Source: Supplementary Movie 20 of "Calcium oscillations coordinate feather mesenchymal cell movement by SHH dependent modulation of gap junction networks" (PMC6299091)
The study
The authors use cultured embryonic chicken dorsal skin to ask how mesenchymal cell movement is coordinated as feather buds elongate, and what calcium, ion channels and gap junctions do in it.

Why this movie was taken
It belongs to the long-term 3D-plus-time calcium imaging of elongating feather buds. It most likely shows an untreated skin explant from a stage H&H 34 embryo; the movie's own description was not available, so the treatment and the exact virtual section are inferred. The skin carries a virus (RCAS-GCaMP6s-T2A-mCherry). Left panel: GCaMP6s calcium sensor (green, brighter when calcium rises) and mCherry (red, made with the sensor, used to correct for uneven infection). Right panel: pseudocolour, taken to be the GCaMP6s/mCherry ratio, with blue low and red high; no colour scale is printed. Explant stacks were taken every 6 min. The printed clock (read as h:min:s) runs from 00:00:00 to 09:08:10. Scale bar 50 µm. Bud orientation and the tissue layers are not labelled.

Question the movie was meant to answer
How is calcium signal distributed in the feather bud, and does it change over several hours?

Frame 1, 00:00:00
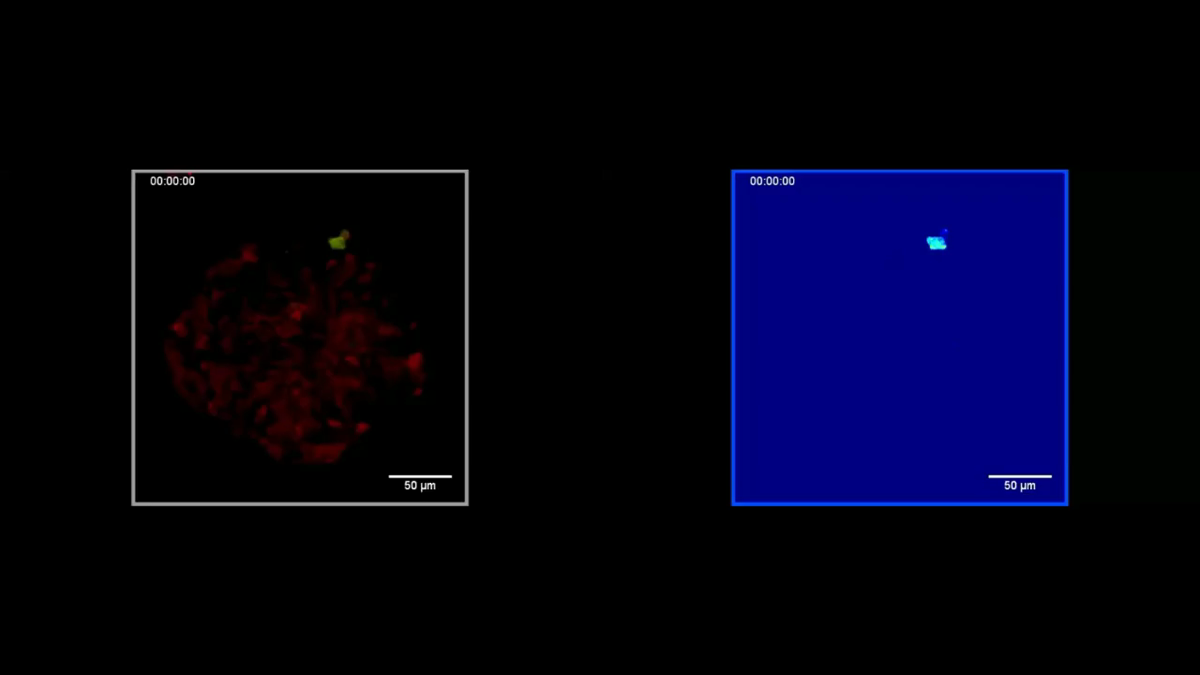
A feather bud is a dome of mesenchymal cells capped by epithelium, and it lengthens partly because the mesenchymal cells move in a coordinated way. In cells generally, cytosolic calcium rises when channels in the plasma membrane or internal stores open, and it can regulate actomyosin contraction and motility. Gap junctions could let neighbouring cells share such signals. The experiment asks where calcium is raised in the bud and whether that pattern changes over hours. The clock gives a new stack about every 8 min, which can show slow shifts in activity but will miss or alias brief spikes.

At the start the bud is almost uniformly quiet. mCherry marks infected cells across a roughly 210 µm wide, rounded bud, so the sensor should be present through much of the tissue, although patchily. Yet nearly all of these cells show little GCaMP6s signal and sit at the bottom of the presumed ratio scale, which means low calcium relative to the rest of the display, not zero. The exception is a patch about 15 µm across at the bud's margin, where one infected cell has an intermediate ratio and the cell adjoining it is much lower. It could be an active epithelial or mesenchymal cell, or a damaged cell loaded with calcium; one frame cannot distinguish these. Coordinated activity is not yet visible.

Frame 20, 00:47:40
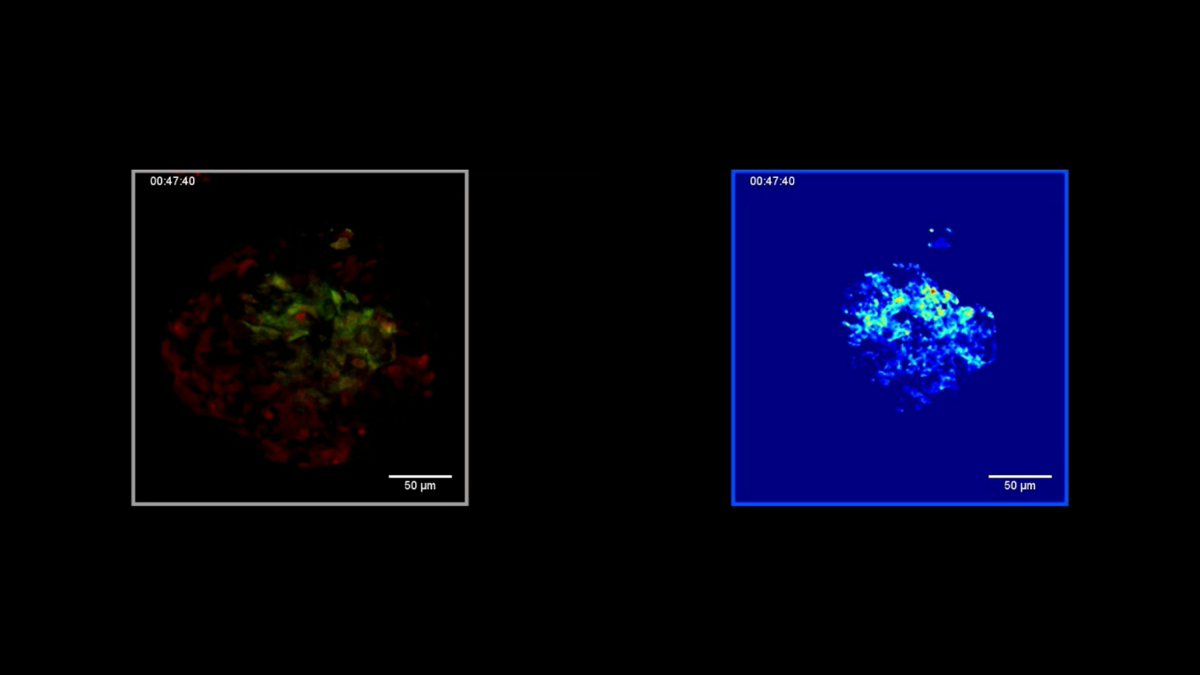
A large group of cells inside the bud has raised its calcium together, while the surrounding cells stay quiet. The active domain is about 105 by 90 µm and off-centre, toward the marginal patch and one flank. GCaMP6s rises more than tenfold in it while its mCherry stays level, and quiet mCherry-positive cells surround it, so uneven infection does not easily explain the boundary. Scattered cells become faintly active by about 24 min, then rise steeply after 32 min, strongest in the half nearer the patch. No front is seen sweeping from one source, though a fast wave would be missed. A side-on section of the same bud (the paper's Supplementary Movie 21) shows the active cells as an arched sheet beneath a thick quiet outer layer, so they are probably mesenchyme under epithelium.

GCaMP6s follows calcium within seconds, so this build-up probably reflects sustained entry or increasingly frequent spikes. Gap-junction coupling or a shared upstream cue could synchronise the cells; neither is tested here. The marginal patch is two adjoining cells that flicker separately: both are quiet at 8 min with mCherry still present, the outer one is active at 16 min, and the inner one at 40 min before dimming again. That argues against cells permanently flooded with calcium.

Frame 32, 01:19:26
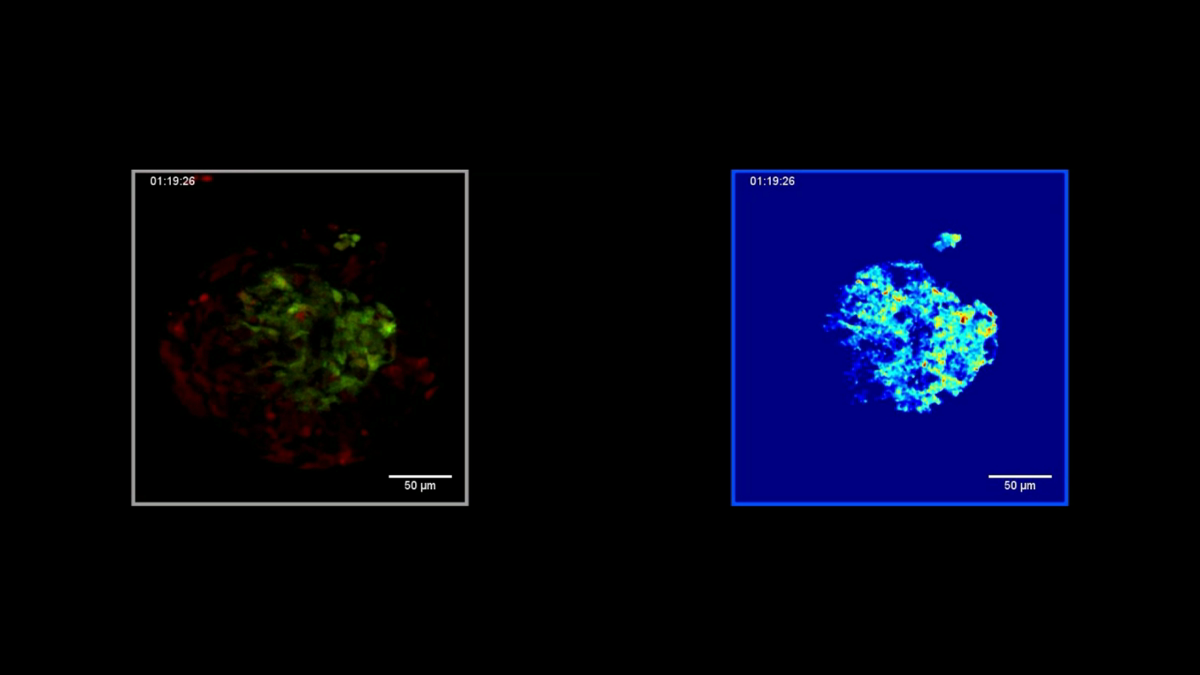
The active cell group has filled in and settled into a sustained high-calcium state. Cells in its quieter half, farther from the marginal patch, catch up by about 55 to 63 min, after which the overall ratio changes little. The strongest cells now lie mostly along one flank, about a quarter-turn to the side of the patch instead of facing it. The domain spreads only about 10 to 20 µm beyond its earlier outline. mCherry-positive cells beyond it stay low, so recruitment probably stops at a difference in cell state, coupling or tissue layer. The small dark centre also has little mCherry, so its calcium cannot be judged.

Single hot spots brighten and fade between stacks while the group stays high, suggesting that cells fluctuate individually on a shared raised level. Continued calcium entry or repeated unresolved spikes could maintain this. The marginal patch rises again from 63 to 79 min, after the domain has levelled off, so it is not in lockstep with it, and it now consists of several small rounded bodies.

Cells barely move within this plane, about 1 µm. In the side-on section of the same bud (Supplementary Movie 21), however, the tissue is rising along the bud axis, by roughly 5 µm in this interval, through growth or lifting of the explant.

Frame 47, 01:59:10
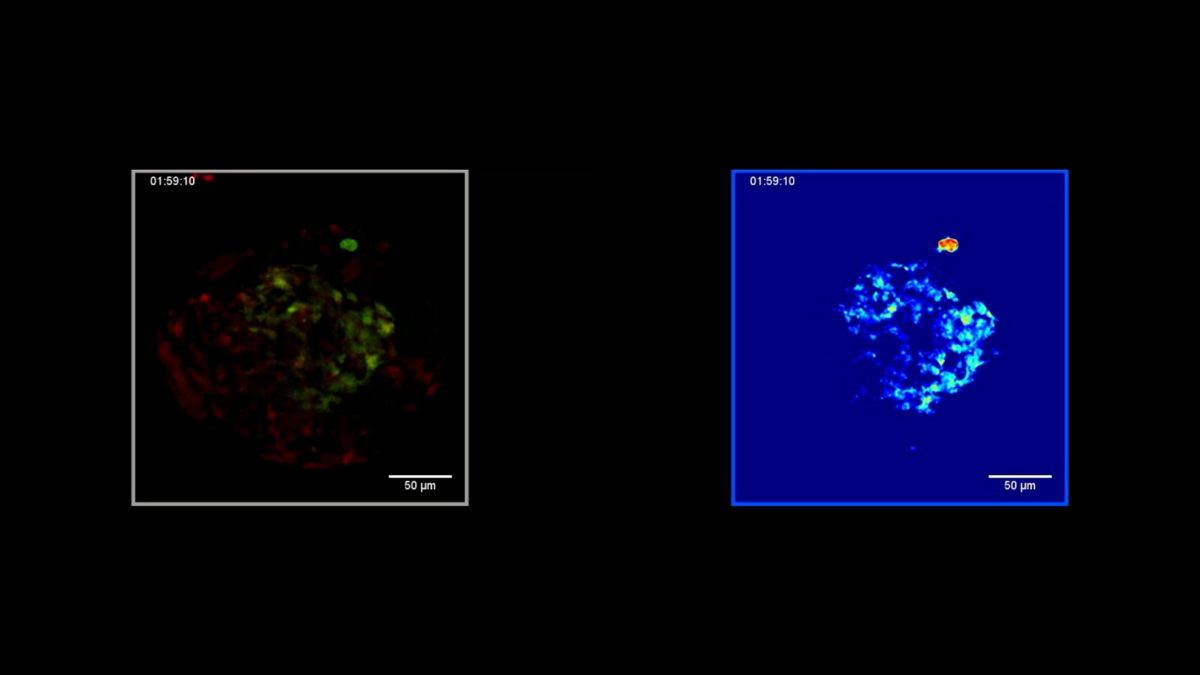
The active cell group is now leaving its shared high-calcium state, and its cells do so unevenly. The plateau largely holds to about 95 min, although cells on the flank opposite the strongest one are already weakening. By 103 min the decline is clear, and by 119 min much of the interior is low. Cells along the strongest flank stay highest, with a weaker cluster persisting across the domain. From 87 to 119 min GCaMP6s in the domain halves while its mCherry falls by under a fifth, so loss of cells or sensor explains little of it. Calcium entry or spiking has probably slowed, letting pumps return calcium to stores or out of the cell; a fall in coupling could make the decline patchy, but is untested.

The marginal patch does the opposite, with its ratio peaking near 103 min. Its cluster of small rounded bodies then reduces to one compact round body by 119 min, whose mCherry is fading, so part of the high ratio comes from lost mCherry. Its bright GCaMP6s still argues against general bleaching, and the fragmented, rounded form makes a stressed or dying cell plausible. Coordinated movement within this plane is still not evident.

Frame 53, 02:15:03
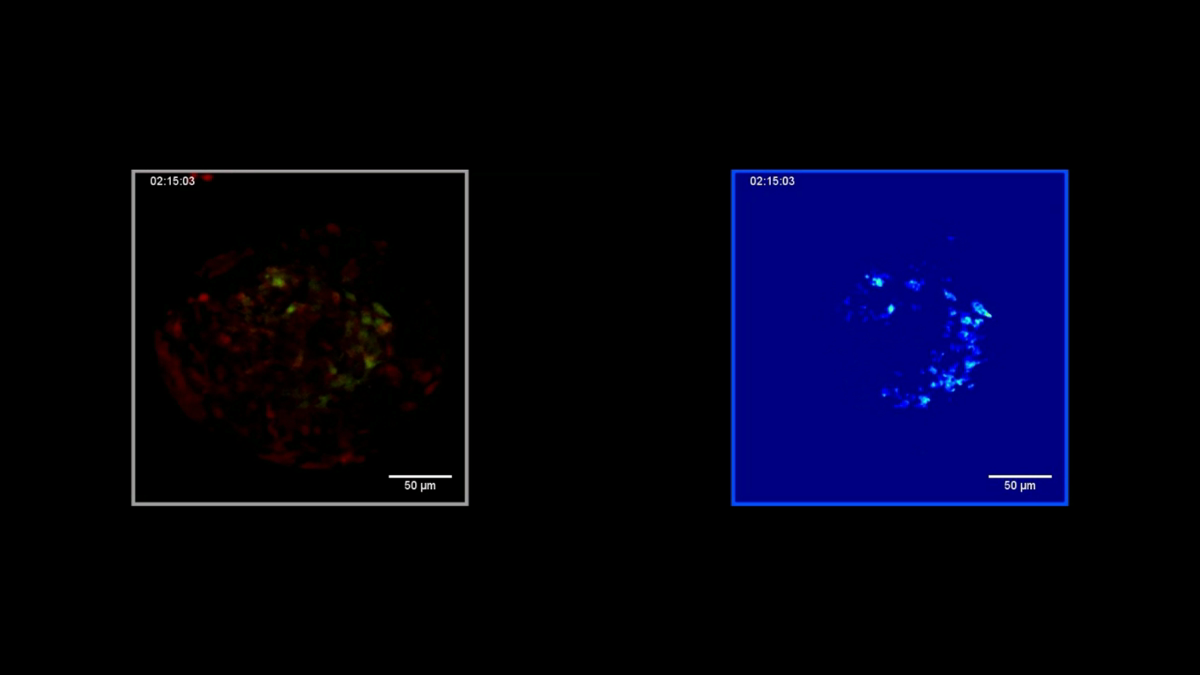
The cell group is shutting down its shared calcium rise, leaving scattered active cells. Most of the drop comes by 02:07, when the interior falls near baseline, and the remaining cells fade more slowly to 02:15. The survivors form a broken arc along the flank where the signal was strongest, plus a few cells on the opposite side. Several are the same cells throughout, including an elongated one at the outer edge, so calcium entry, clearance or coupling probably differs from cell to cell. Between 01:59 and 02:15 GCaMP6s in the domain falls by more than half while mCherry there falls by less than a tenth, and a side-on section of the same bud (Supplementary Movie 21) dims through its depth, so this is a real calcium drop and not cells leaving the plane. The whole episode has lasted well over an hour, much longer than a single brief calcium spike.

The rounded marginal patch stays high at 02:07, then is gone by 02:15. Its mCherry vanishes together with its GCaMP6s, unlike its earlier dark moment at 8 min when mCherry remained. The body has therefore burst, detached or left the section, which a simple return to low calcium would not produce.

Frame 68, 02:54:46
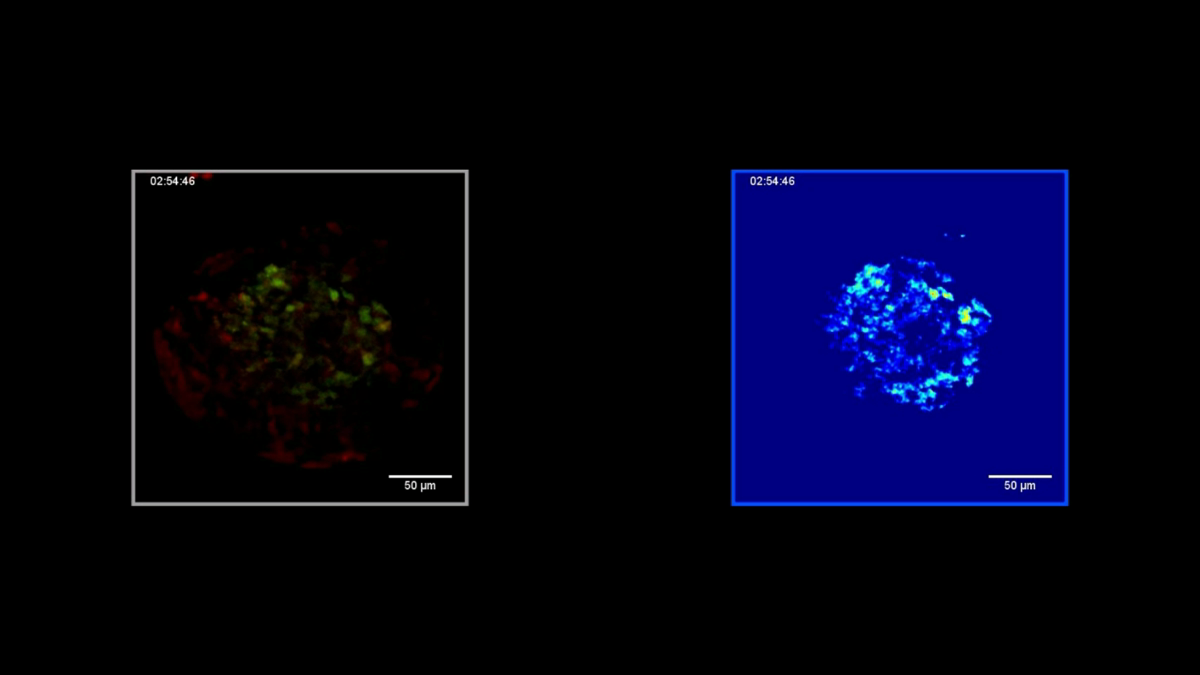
The same cell group is raising its calcium together again, so the earlier shutdown was reversible and the cells kept their ability to respond. Activity bottoms out near 02:23, when interior cells are almost silent, then rebuilds around the rim from 02:31. Interior and opposite-flank cells join faintly by 02:39, and the rise steepens through 02:47 to 02:55 with no sign yet of levelling.

Several cells that stayed active through the lull now reach the highest ratios. They could seed their neighbours through gap junctions, or simply respond sooner to a shared cue; the edge-first order fits both. Because the active tissue is an arched sheet, the rim is also where this plane cuts its outer face. Calcium entry has probably resumed after stores or channels recovered, but this is a guess.

The active group again spans nearly 120 µm, close to its first-episode width, with silent mCherry-positive cells outside. The cluster at the shoulder between the former patch and the opposite flank is now among the stronger regions, so the internal balance can shift. Two onsets about two hours apart suggest slow cycling but do not establish a period. The rounded marginal patch has not returned, so this second rise does not need it.

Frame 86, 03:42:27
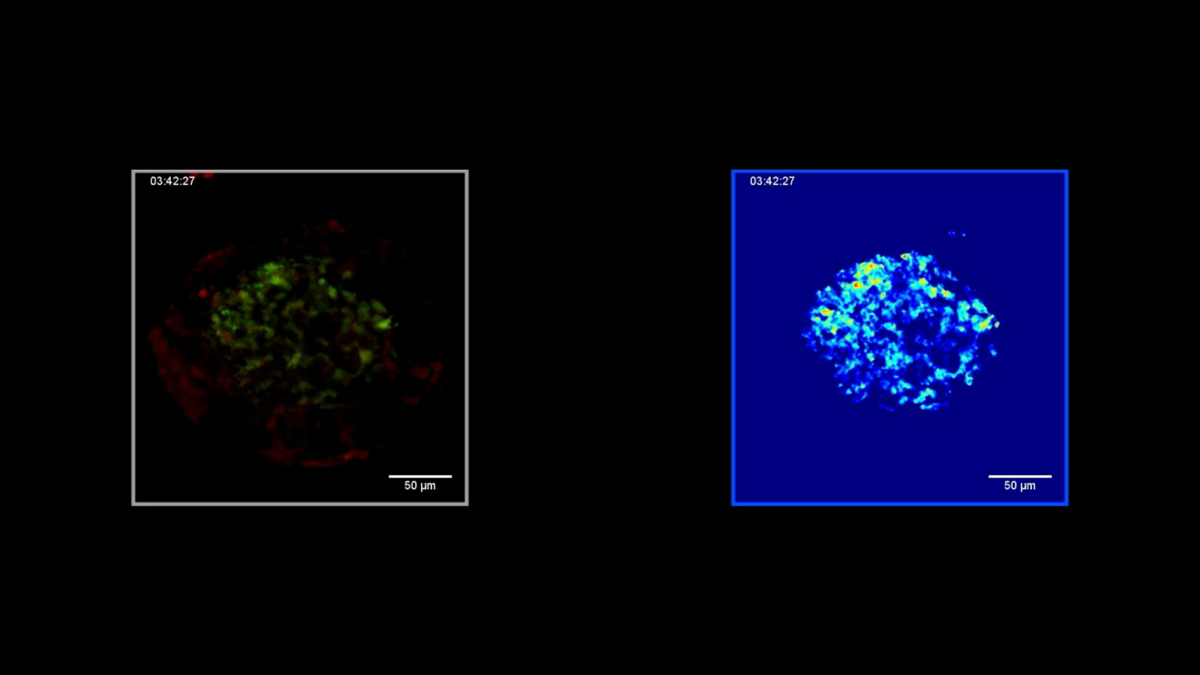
The second calcium rise is still building, and its centre of activity is shifting to the flank opposite the one that led the first episode. The ratio increases only modestly until about 03:18, then faster from 03:26. The shoulder cluster becomes strongest, and cells farther out along that flank, faint at 02:55, reach high ratios by 03:34 to 03:42. The edge farthest from the former marginal patch gains little, and a pocket inside the domain stays low.

The active group widens to about 140 µm, mostly on that flank. mCherry there stays level and landmarks shift by only about 2 µm in the plane, so these are probably newly active cells rather than cells migrating outward, though weak signals crossing the display threshold would add to the effect. In a side-on section of the same bud (Supplementary Movie 21) activity likewise extends down this flank. That view also shows the tissue still rising, more slowly, so the plane now cuts the bud more than 20 µm nearer its base than at the start. The outermost mCherry-positive cells remain silent.

This slow, outward, one-sided recruitment would fit coupling between neighbours or a graded sensitivity to a shared cue. Unlike the first episode, this one is still climbing after over an hour, so the two are not identical cycles.

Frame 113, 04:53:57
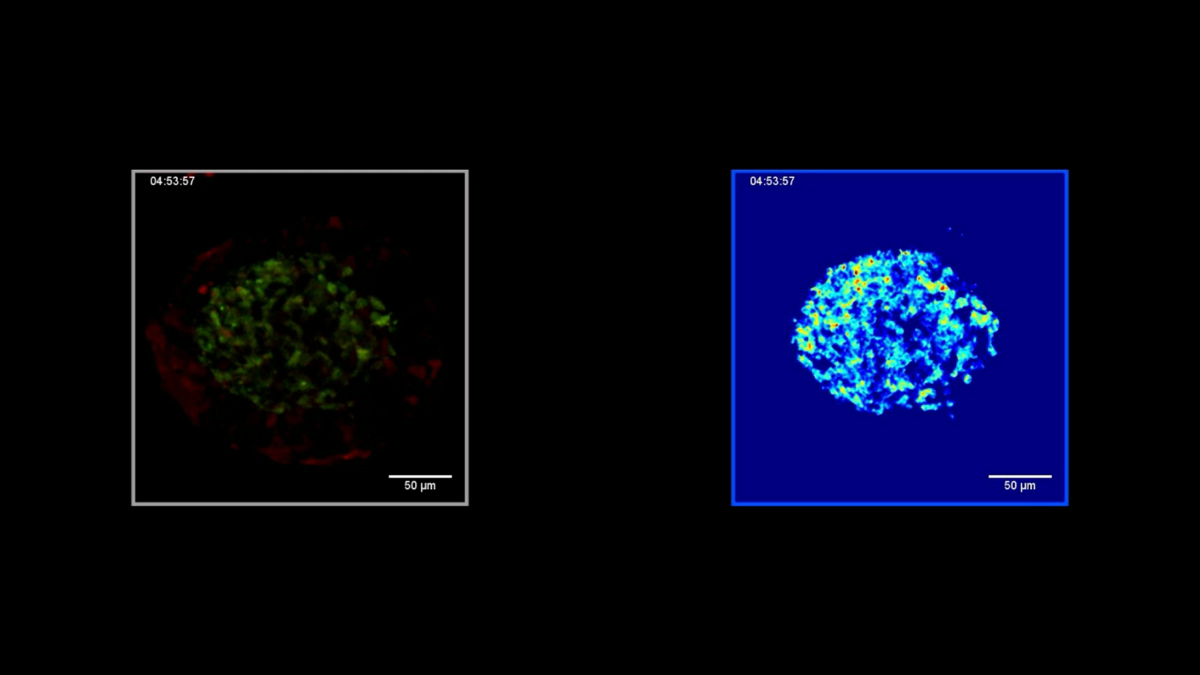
The bud's cell group is moving into a broad, sustained high-calcium state, with its lagging members catching up. Little changes by 03:50. By 04:06 more cells join along the newly recruited flank, and from 04:14 to 04:30 the weak edge farthest from the former marginal patch and much of the interior fill in. After that the overall level rises only slowly. The group gains only about 10 µm in width, so most of the change is recruitment within it. GCaMP6s itself also becomes more even across these cells, so fading mCherry alone would not explain the higher ratio.

Individual cells still fluctuate: one interior cell flares at 03:50 and is low by 04:06, and the hottest spots end up spread along the flank and shoulder. Continued calcium entry, perhaps shared through gap junctions, could hold the group up while single cells spike.

The first episode had collapsed within about 90 minutes; this one has lasted over two hours, which weakens the slow-cycling idea. The outer mCherry-positive cells remain silent. Cells move little within this plane, and in a side-on section of the same bud (Supplementary Movie 21) the rise that carried the tissue about 25 µm along the bud axis has nearly stopped.

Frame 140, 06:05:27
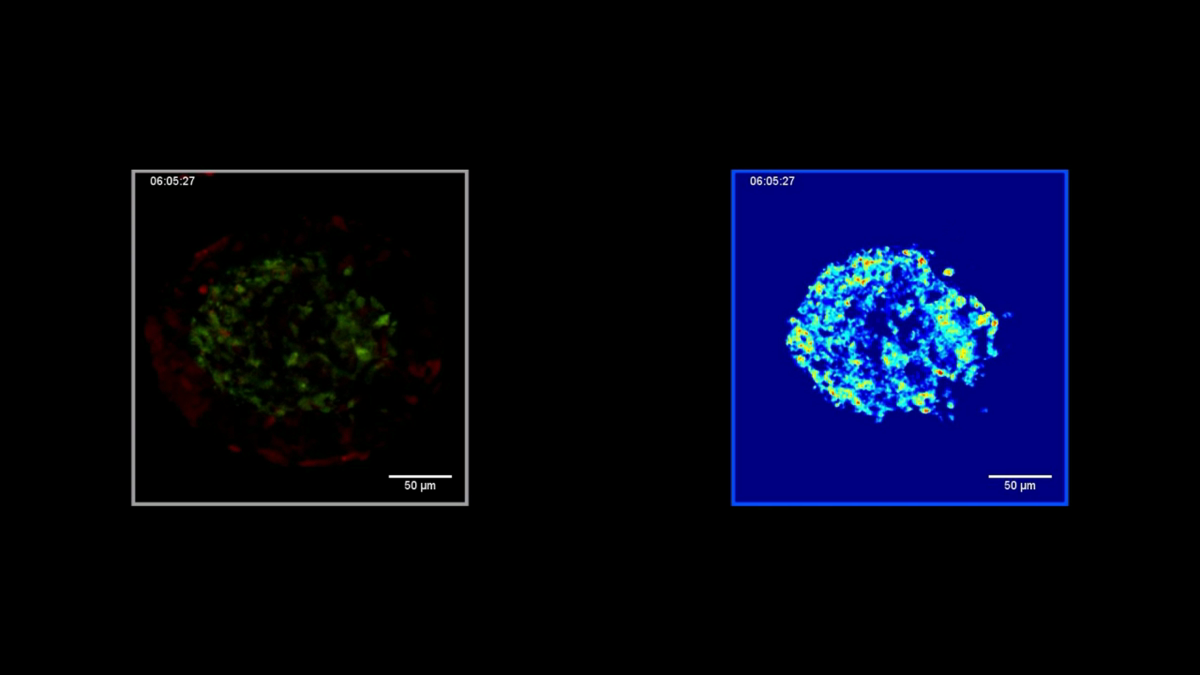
The bud's cell group is holding its shared high-calcium state, now for over three hours, while the middle of the section darkens. The summed ratio hardly changes, but from about 05:18 a wider dark centre appears inside a broken ring of active cells, strongest along opposite flanks. GCaMP6s and mCherry fall together in this centre, and the few core cells that keep clear mCherry stay at raised ratio, so a calcium fall there is not shown.

A side-on section of the same bud (Supplementary Movie 21) shows the active sheet still arching over the tip, with this plane cutting below its crest. A second bud with almost no calcium activity (Supplementary Movie 23) also loses its core mCherry by this time. The ring is therefore probably a cut through the arched sheet around a core whose label is no longer seen, because labelled cells are displaced or lost or overlying tissue blocks the light.

Single cells still flare and fade within a frame or two, including one near the shoulder that peaks at 05:41. An outlying cell just beyond it brightens in place while the cells between dim, so it has not migrated out. A few other outlying cells light up faintly, but most outer mCherry-positive cells stay silent.

